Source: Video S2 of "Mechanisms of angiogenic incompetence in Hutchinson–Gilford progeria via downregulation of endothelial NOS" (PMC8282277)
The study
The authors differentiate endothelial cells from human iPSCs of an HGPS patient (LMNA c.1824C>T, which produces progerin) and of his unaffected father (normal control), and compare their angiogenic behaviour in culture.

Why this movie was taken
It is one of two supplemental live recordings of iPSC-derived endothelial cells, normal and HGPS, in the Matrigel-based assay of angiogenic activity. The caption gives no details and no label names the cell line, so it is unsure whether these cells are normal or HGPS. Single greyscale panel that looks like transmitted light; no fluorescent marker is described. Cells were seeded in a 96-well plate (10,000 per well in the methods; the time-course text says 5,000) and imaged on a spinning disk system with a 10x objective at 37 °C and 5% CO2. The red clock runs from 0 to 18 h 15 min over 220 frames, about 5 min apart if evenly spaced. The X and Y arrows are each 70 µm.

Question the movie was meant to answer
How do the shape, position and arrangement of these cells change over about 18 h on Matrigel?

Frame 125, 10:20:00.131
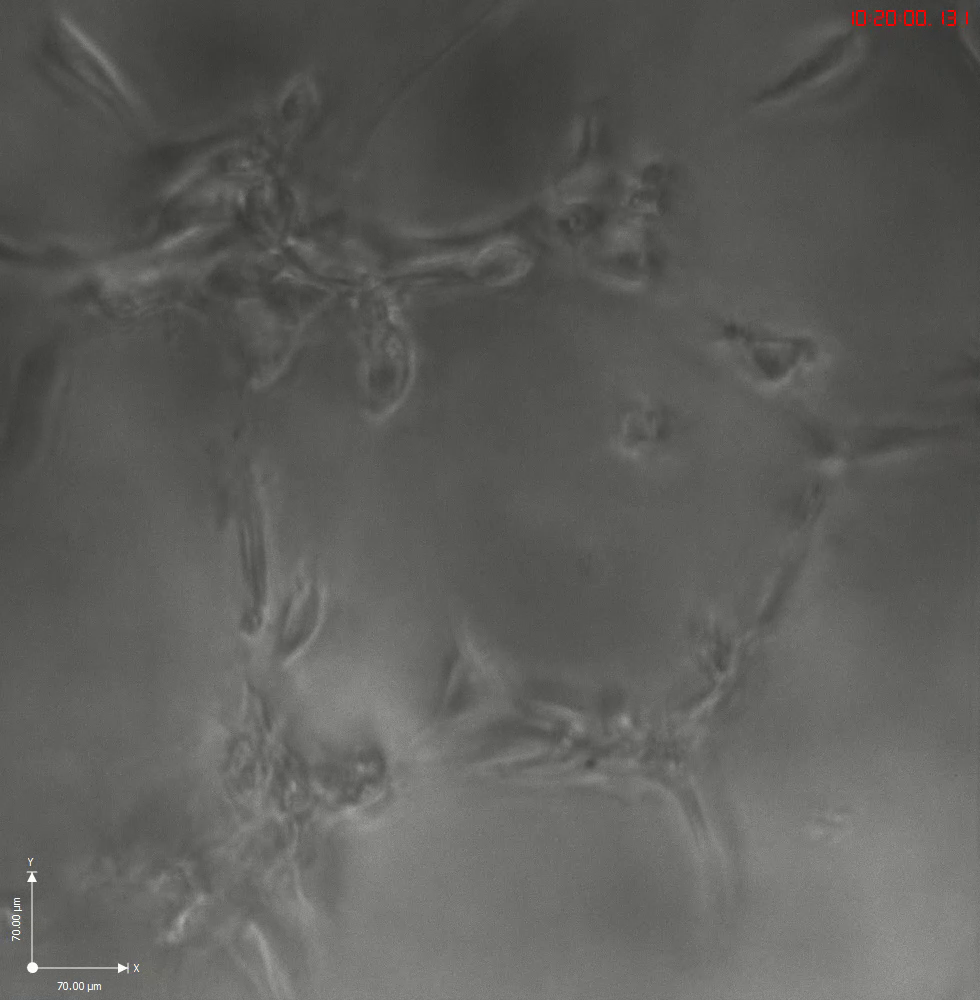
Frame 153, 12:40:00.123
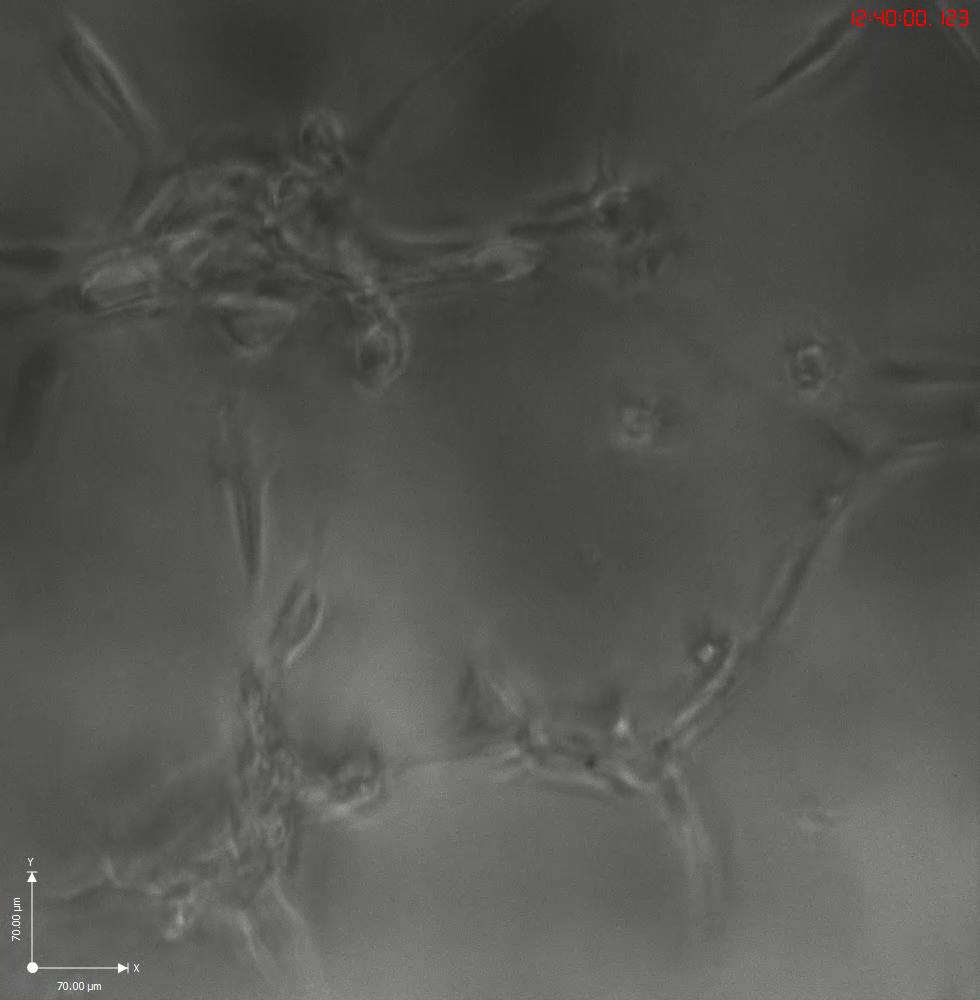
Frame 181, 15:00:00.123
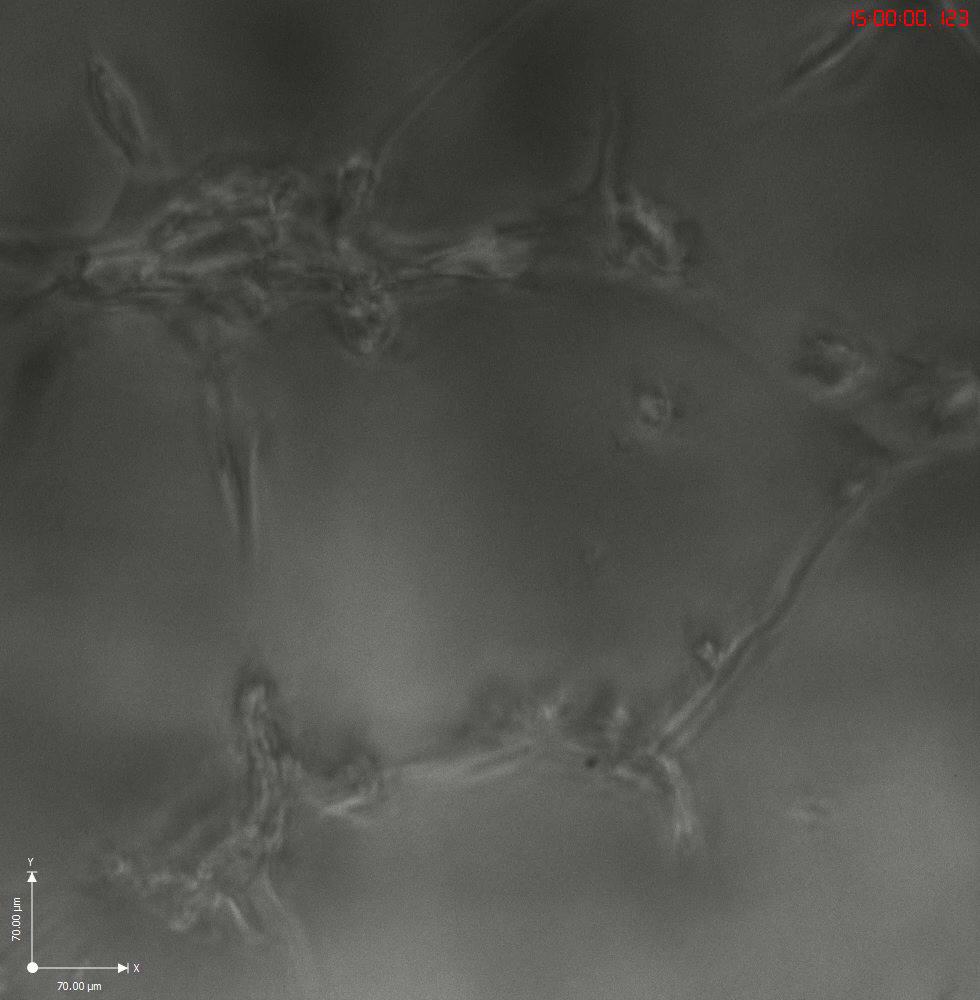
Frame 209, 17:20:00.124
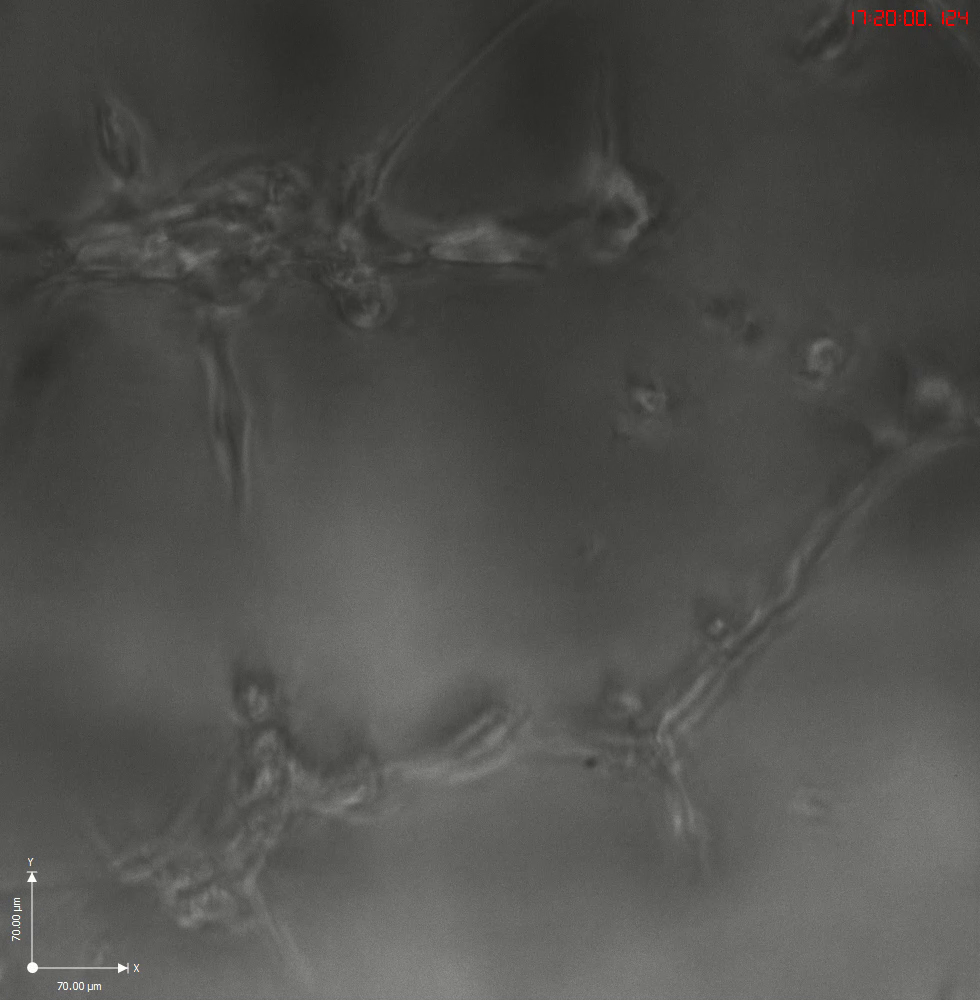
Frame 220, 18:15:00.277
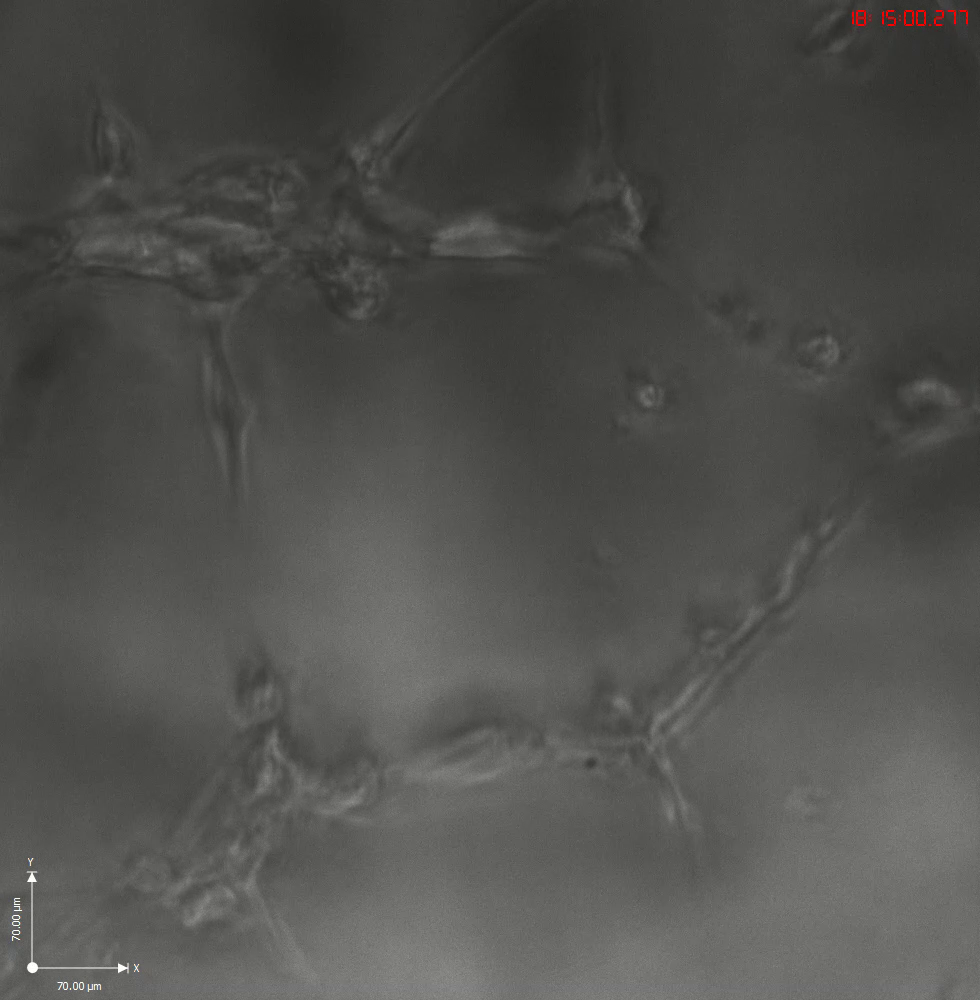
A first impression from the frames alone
A faint track outlives the bridge by about 6 h and later processes reuse it. After the snap-back at 10:10, a faint line still crosses the gap. The cluster sends processes along it around 11:05-11:35 and from 13:15, the second touching the opposite cell briefly. The line vanishes by 16:25. The notes raise strained gel or a remnant process. A further possibility is a trail of retraction fibres or deposited matrix acting as a short-term memory of an earlier link. The two later attempts following one line is the notable part, although aiming at the nearest neighbour would produce the same direction.

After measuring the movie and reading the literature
A thin thread survives a broken cell bridge
After one bridge of blood-vessel cells snapped on a gel, a thin thread stayed across the gap for about six hours; two later cell arms met it, but it shifted sideways during the second, and nothing shows that it steered them.

No test of steering was possible: there is no label and no cut, and this is one thread in one gap. The geometry that can be measured does not favour steering in either of the two processes.

When endothelial cells make a network on Matrigel, links are pulled tight and some fail. Here the upper right link thins from about frame 100 and snaps between 10:05 and 10:10. The first reader saw a faint line survive in the gap and suggested that later cell arms reuse it as a memory of the old link.

The line is real. Its contrast is about 9 to 18 standard deviations beyond blank gel on the same frames from just after the snap until about 16:20, and it reaches background by 16:30. By eye, part of it already lies beneath the failing bridge from about 8:40. Two arms leave the cluster, about 10:55-11:40 and 13:05-14:45, the second seeming to touch the opposite cell. The line outlasts both, so it is not simply the tip of an arm.

What does not hold is that the arms follow a fixed line. The first arm's shaft lies at 52-81 degrees and the second's at 38-48, while the line lies mostly near 33-37; only the tips meet it. The bearing to the opposite cell is 36-37 degrees, too close to the line to separate the two, and the first arm fits neither. The line itself also moves: during the second attempt its far part shifts sideways about 13 micrometres in 50 minutes, with nothing left at the old place, and does not return. Whether the arm, the gel or the neighbouring node pulled it is untested. In the companion movie one process crosses a gap with no line detected ahead of it.

The best reading is a tethered remnant, either cell membrane or strained gel; these images cannot choose. It faded without recoil of the node, so it bore little load by the end.

The paper reports that HGPS networks disintegrate from 8 h, but none of its figures of this assay, all opened, describes a surviving thread. Bridging over strain lines is published for endothelial cells, the nearest result, as are permanent deformation of Matrigel and retraction-fibre tracks as spatial memory. What is left is one uncontrolled example, in which neither of two attempts restored the link. Beads, a membrane label and cutting the thread would test composition and guidance.

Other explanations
1. Fixed trail (deposited matrix or adherent fibres) that steers later processes. For: outlives the bridge; both tips end on it; a trail embedded in gel could move if the gel moves. Against: sideways shift; shaft angles in 2 of 2 processes do not match better than other targets; 1 S1 process crosses without a line. About 8%.
2. Nearest-neighbour aiming as the account of direction (not of the line, so not exclusive with the best explanation). For: process 2 ended at the opposite cell. Against: process 1 (52-81 deg) is steeper than the bearing to cell (36-37) or node (44-46), and process 2's shaft is closer to the node bearing; so it is not shown either. The line and the cell bearing differ by only a few degrees and cannot be separated. About 50%.
3. The line is only the thin distal end of each process. For: tips taper into it. Against: present before process 1, between processes (frames 143-157) and after process 2 (frames 180-196), about 9-13 SD. About 5%.
4. Thread replaced by a fresh one drawn by process 2. Against: stepwise shift with no gap and no second line. About 10%.
5. Optical or focus artefact. Against: blank controls. About 2%.

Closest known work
Nearest: PMC4133044 (van Oers 2014, opened): a model where cells bridge a gap along matrix stretch lines and two sprouts reconnect over 'strain bridges' while other links break, beside bovine endothelial imaging; cites Vernon and Sage for gel ribbons radiating from endothelial cells in Matrigel. Same: lines across gaps, bridging. Differs: lines from current pulling, not the residue of a snapped link.
PMC6327038 (opened): endothelial cells permanently deform Matrigel; cells reseeded on pre-organised synthetic fibres keep a network shape by contact guidance. Differs: population level, no single torn link.
PMC10431708 (opened): fibroblast membrane tracks from retraction fibres act as spatial memory for cancer cells. Differs: cell types, anchored tracks.
PMC8257581 (opened): MDCK fibronectin and laminin footprints affect later paths. Differs: system.
PMC8956187: search opening only, not opened.
Left as new: one time-lapse example in iPSC endothelial cells of a thread outlasting a snapped link by about 6 h and being displaced while a later process is out.

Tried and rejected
First blank-gel nulls included cells (minima to about -11); under them the line was not distinguishable. Discarded and repeated in cell-free gel. Patch registration on the cluster and isolated cell gave implausible jumps; only node and left tube are quoted. Snap-with-recoil of the thread at frame 197: rejected, no node movement and fading over 2-3 frames. Elastic return of the thread after process 2: not seen. Left gap of the same movie: no line and no crossing process late on; 1 uncontrolled case that would fit guidance, but too weak to count. Dark-speck drift tracking jumped between objects and was not used.

